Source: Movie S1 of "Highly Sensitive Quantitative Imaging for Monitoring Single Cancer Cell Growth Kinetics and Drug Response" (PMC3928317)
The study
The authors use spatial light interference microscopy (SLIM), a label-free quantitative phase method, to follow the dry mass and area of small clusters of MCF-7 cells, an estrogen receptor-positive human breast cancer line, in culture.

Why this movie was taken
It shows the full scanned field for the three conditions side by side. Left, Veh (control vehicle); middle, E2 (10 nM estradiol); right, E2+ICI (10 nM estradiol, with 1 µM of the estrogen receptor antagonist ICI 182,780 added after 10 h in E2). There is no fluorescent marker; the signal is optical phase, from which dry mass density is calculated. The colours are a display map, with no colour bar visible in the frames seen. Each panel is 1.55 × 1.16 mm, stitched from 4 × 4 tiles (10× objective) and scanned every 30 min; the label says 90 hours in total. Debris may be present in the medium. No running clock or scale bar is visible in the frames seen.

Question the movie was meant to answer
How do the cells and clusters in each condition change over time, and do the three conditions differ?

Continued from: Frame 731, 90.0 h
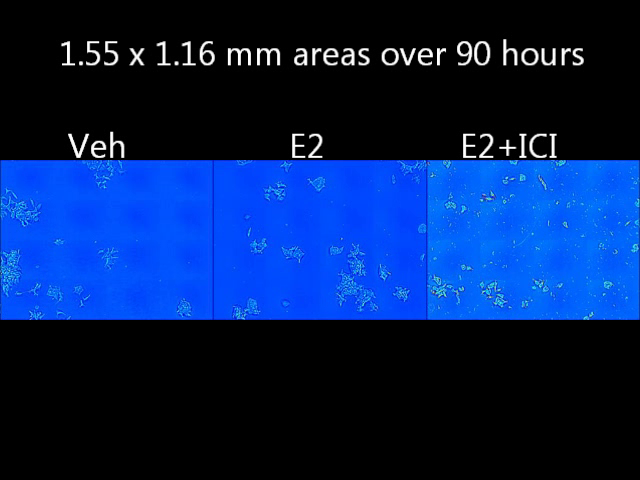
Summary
MCF-7 cells build mass, divide and stay joined through cell contacts; estradiol acting through estrogen receptor alpha is known to drive their cycle, and ICI 182,780 removes that receptor. Many starting bodies are already small clusters, and they grow into colonies. From 0 to about 25 h, clusters mainly attached, compacted, spread and split, with area up about a third in E2 and a tenth in vehicle. From 25 to 37 h area stayed flat as groups consolidated. After about 40 h both fields expanded, slowly and then faster: roughly double by 73 h and about 3.4 times (vehicle) and 3.5 times (E2) the start by 90 h.

Isolated groups, such as the mid-field vehicle group and the E2 group at far lower right, enlarged three- to fivefold with no later neighbour joining, and the close-up of that E2 group in Movie S2 shows its internal cell outlines multiplying. Growth with division is therefore the best explanation, alongside spreading, although mitosis itself is not resolved; one vehicle cell becoming two near 84 h is the best candidate. Floating clumps also settled, for example in the upper E2 group at 43.4 h, so a new outline is not always a daughter. E2+ICI groups that could be followed reached only about 1.9 times their start.

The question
The movie answers it partly. Vehicle and E2 cells change from scattered small clusters into large islands, with more than half of the gain after about 70 h, and they do not separate clearly: E2 leads early, partly by flattening, and vehicle catches up. E2+ICI cells are restrained: from about 15 h, after the likely ICI addition, followed groups enlarge about 1.6 times against about 3 times in the other fields. Many upper and right-hand bodies barely enlarge from 25.6 to 90 h, while the lower-centre group triples from its start. In Movie S2 the chosen E2+ICI cluster also expands less (three- to fourfold) than the vehicle and E2 ones (five- to sixfold). This fits blockade limiting growth without widespread death. Debris and higher background hamper the E2+ICI field, area is not mass, and there is one field per condition, so dry mass normalised to each start, with replicates, is needed.

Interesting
Vehicle colonies expand without added estradiol, notably along the left edge between 48.1 and 90 h. MCF-7 cells in steroid-free, phenol red-free medium elsewhere stop in G1 (PMC2882356), whereas ligand-free receptor can support growth-factor-driven cycling (PMC3476977). Residual estrogen or growth factors could therefore sustain them. I am confident of the expansion, not its cause. Test vehicle with and without ICI in stripped, phenol red-free medium, measuring colony dry mass and EdU.

Two lower E2+ICI groups enlarge by 90 h while many isolated bodies do not. Local contacts could favour survival or escape from blockade, or some bodies may be debris or nonviable. I am moderately sure of the contrast. Test by seeding singles and clusters, tracking mass with a viability dye, then staining receptor and Ki67.

A small round body at the bottom of the E2 field stays similar from 25.6 to 90 h while nearby groups expand. It could be a quiescent, senescent or dying cell, or debris; my confidence that it is a living arrested cell is low. Test with higher-resolution tracking, a FUCCI reporter and viability and senescence staining.

